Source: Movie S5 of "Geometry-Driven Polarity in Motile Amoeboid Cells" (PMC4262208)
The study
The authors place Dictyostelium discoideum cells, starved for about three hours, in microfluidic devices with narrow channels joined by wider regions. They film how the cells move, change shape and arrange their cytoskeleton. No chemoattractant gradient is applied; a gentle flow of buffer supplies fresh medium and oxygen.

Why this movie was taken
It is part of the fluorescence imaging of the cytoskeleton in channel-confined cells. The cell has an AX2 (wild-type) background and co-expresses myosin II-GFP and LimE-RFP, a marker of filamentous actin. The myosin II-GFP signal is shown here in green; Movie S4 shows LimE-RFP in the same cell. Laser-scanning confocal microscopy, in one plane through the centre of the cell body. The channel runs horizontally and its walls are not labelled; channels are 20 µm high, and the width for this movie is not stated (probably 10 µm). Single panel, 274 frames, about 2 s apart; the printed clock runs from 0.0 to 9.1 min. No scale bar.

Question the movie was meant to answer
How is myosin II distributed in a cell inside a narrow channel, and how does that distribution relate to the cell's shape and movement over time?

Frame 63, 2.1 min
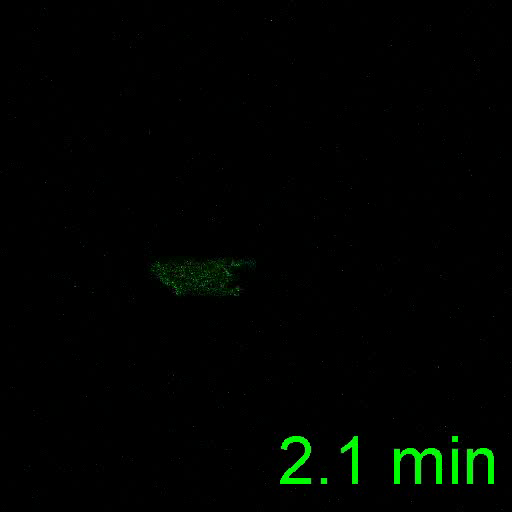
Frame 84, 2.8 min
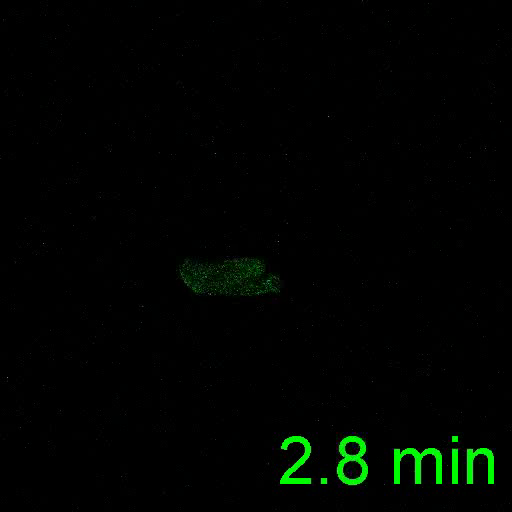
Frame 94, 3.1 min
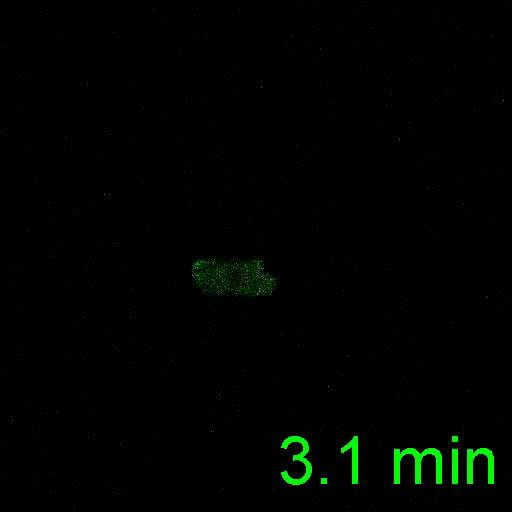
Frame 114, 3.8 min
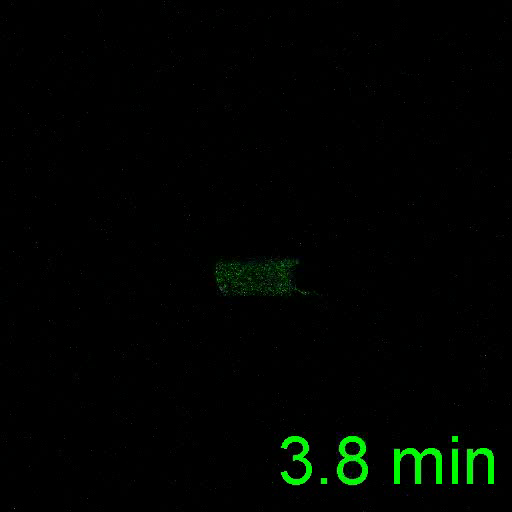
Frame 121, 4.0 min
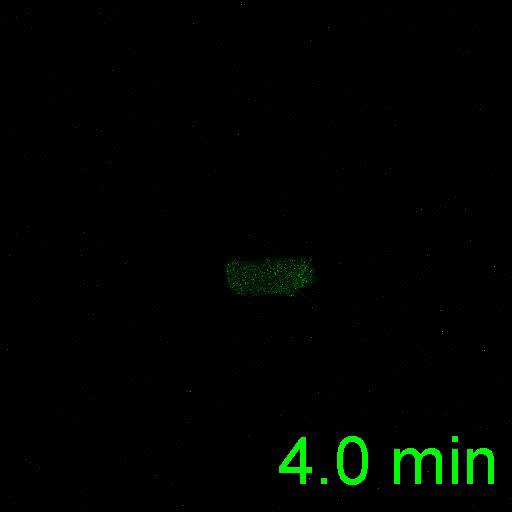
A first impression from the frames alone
The rear moves at nearly constant speed while the front keeps switching walls, and it catches up after its one slow spell. Seen: rough reading of the contact sheets puts the rear edge close to a straight line against time from about 2 to 9 min, at about one channel width per minute. Deviations stay within roughly a fifth of a channel width. The slow spell at about 5.7-6.2 min is followed by faster movement at 6.2-6.5 min that returns the rear to the same line. The front meanwhile grows, stalls and drops prongs many times, and the rear rim of myosin II comes and goes. Inference: the rear may set the pace, with front changes absorbed as shape changes; catch-up suggests control of length or tension rather than independent steps. A non-cellular alternative matters: buffer flow or pressure could push a plug-like cell at steady speed, although prong tips that hold still against a wall show adhesion.

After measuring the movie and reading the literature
Steady rear, jerky front in one confined amoeba
In one channel-filling amoeba the back end advanced at a nearly even speed while the front surged and withdrew along alternate walls, as the source paper already plots; its single slow spell does not show that the back sets the pace or controls cell length.

First, what is missing. The proposed cause, a rear that sets the pace and corrects its position, needs many cells and a perturbation; neither is available. In independent cells I could not show even the basic contrast: 0 of 2 examined. In the myosin II-null cell the front is steadier or noisier than the rear depending on threshold, and noisier rear was found with a fixed threshold. In S1 both ends look fairly straight and tracking failed.

In this one cell the observation is correct. Between frames 63 and 262 the rear advances one channel width per minute and stays within 0.20 width of a straight line. Its speed varies by 17%, against 59-66% for the front. The rear is the steadier end in 5 of 5 windows in both labels.

There is one slow spell of the whole rear (frames 172-188), followed by faster movement. The front slowed and recovered with it. The bottom corner lagged most, clearly in the myosin movie and less so in the actin movie. LimE at that corner was high, and corner speed falls with local LimE at other times too (r = -0.32 and -0.40). A corner briefly held at a wall patch would explain the spell. This is inference, and edge tracking on the same image may add to the correlation.

Catch-up is not established. Successive rear steps are negatively correlated overall, and moderately so before the spell in the actin movie, which favours correction; but shuffled steps give nearly as straight a path (p = 0.13-0.18), and only 3 of 8 slow corner spells in S5 and 1 of 5 in S4 were followed by clear overspeed. Front and rear speeds are strongly coupled near zero lag in two of four segments and weakly or not in the others, so neither end is shown to lead. Flow pushing is unlikely for these cells in general.

The paper already contains the result. Fig. 2A,B plot front and back corners, and my traces match by eye, with the 6.2 min dip. Its text says the back corners move synchronously while the front zigzags, and the kymographs in Fig. 4B and Fig. S1B show straight rears under jagged fronts. A later paper describes a continuous rear with an episodic front in a blebbing Dictyostelium cell in a channel (PMC7849737). What is left is a variance ratio for one cell and an untested link between rear-corner pauses and wall actin.

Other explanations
1) Rear sets the pace, with active length or tension control (about 8%). Decisive tests (perturbation, many cells) cannot be run here. For: rear residual displacement stops growing (0.08 W at 10 frames, 0.10 at 90); 15-frame steps have lag-1 correlation -0.55 (S4 -0.60); before the spell it is -0.10 in S5 but -0.30 in S4 (20 frames: -0.23 and -0.46; only 3-5 pairs), and in 205-262 -0.53 and -0.71 (4 pairs). Against: block-shuffled steps give similar straightness (p = 0.18; S4 0.13). Of 8 slow corner spells in S5, 3 were followed by mean speed above 1.1 W/min over 30 s, two of these being the same event; in S4 1 of 5.
2) Front drives rear at a fixed lag. Speed correlation peaks near zero lag, 0.54 against a 95% shift level of 0.52 (S4 0.54 against 0.54). By segment (S5/S4): 45-100 -0.07/0.11; 100-148 0.72/0.66; 148-205 0.76/0.81; 205-262 0.29/0.16. Strong coupling in 2 of 4 segments, so front-rear coupling is real at times, but neither end is shown to lead.
3) Flow pushes a plug (about 2%). Equal numbers move with and against flow, cells do not block the cross section, and two S1 cells move oppositely in one channel. Flow in this movie is not known.
4) Tracking artefact (about 2%): two labels agree.

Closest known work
PMC4262208 (opened): same contrast plotted, very probably same cell. PMC7849737 (passages opened): Dictyostelium in narrow channels; of a blebbing cell, 'the rear contracts continuously while the front protrudes episodically'; differs in narrower channels, cAMP gradient, blebs. PMC5863766 (passages opened): Dictyostelium front and rear margins tracked; equal mean speeds during movement. PMC3310873 (abstract only): alternating pseudopods. Left as new: one cell's variance ratio and an untested link between a held rear corner and local LimE.

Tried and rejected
Fixed front-rear lag; catch-up as a rule (shuffle p 0.13-0.18, minority of corner spells); flow push; myosin-null front comparison (threshold dependent, one setting against); S1 tracking (failed); second cell as flow reporter (unreliable segmentation). The claim that step anticorrelation vanishes before the event was withdrawn: it is weak in S5 and moderate in S4.

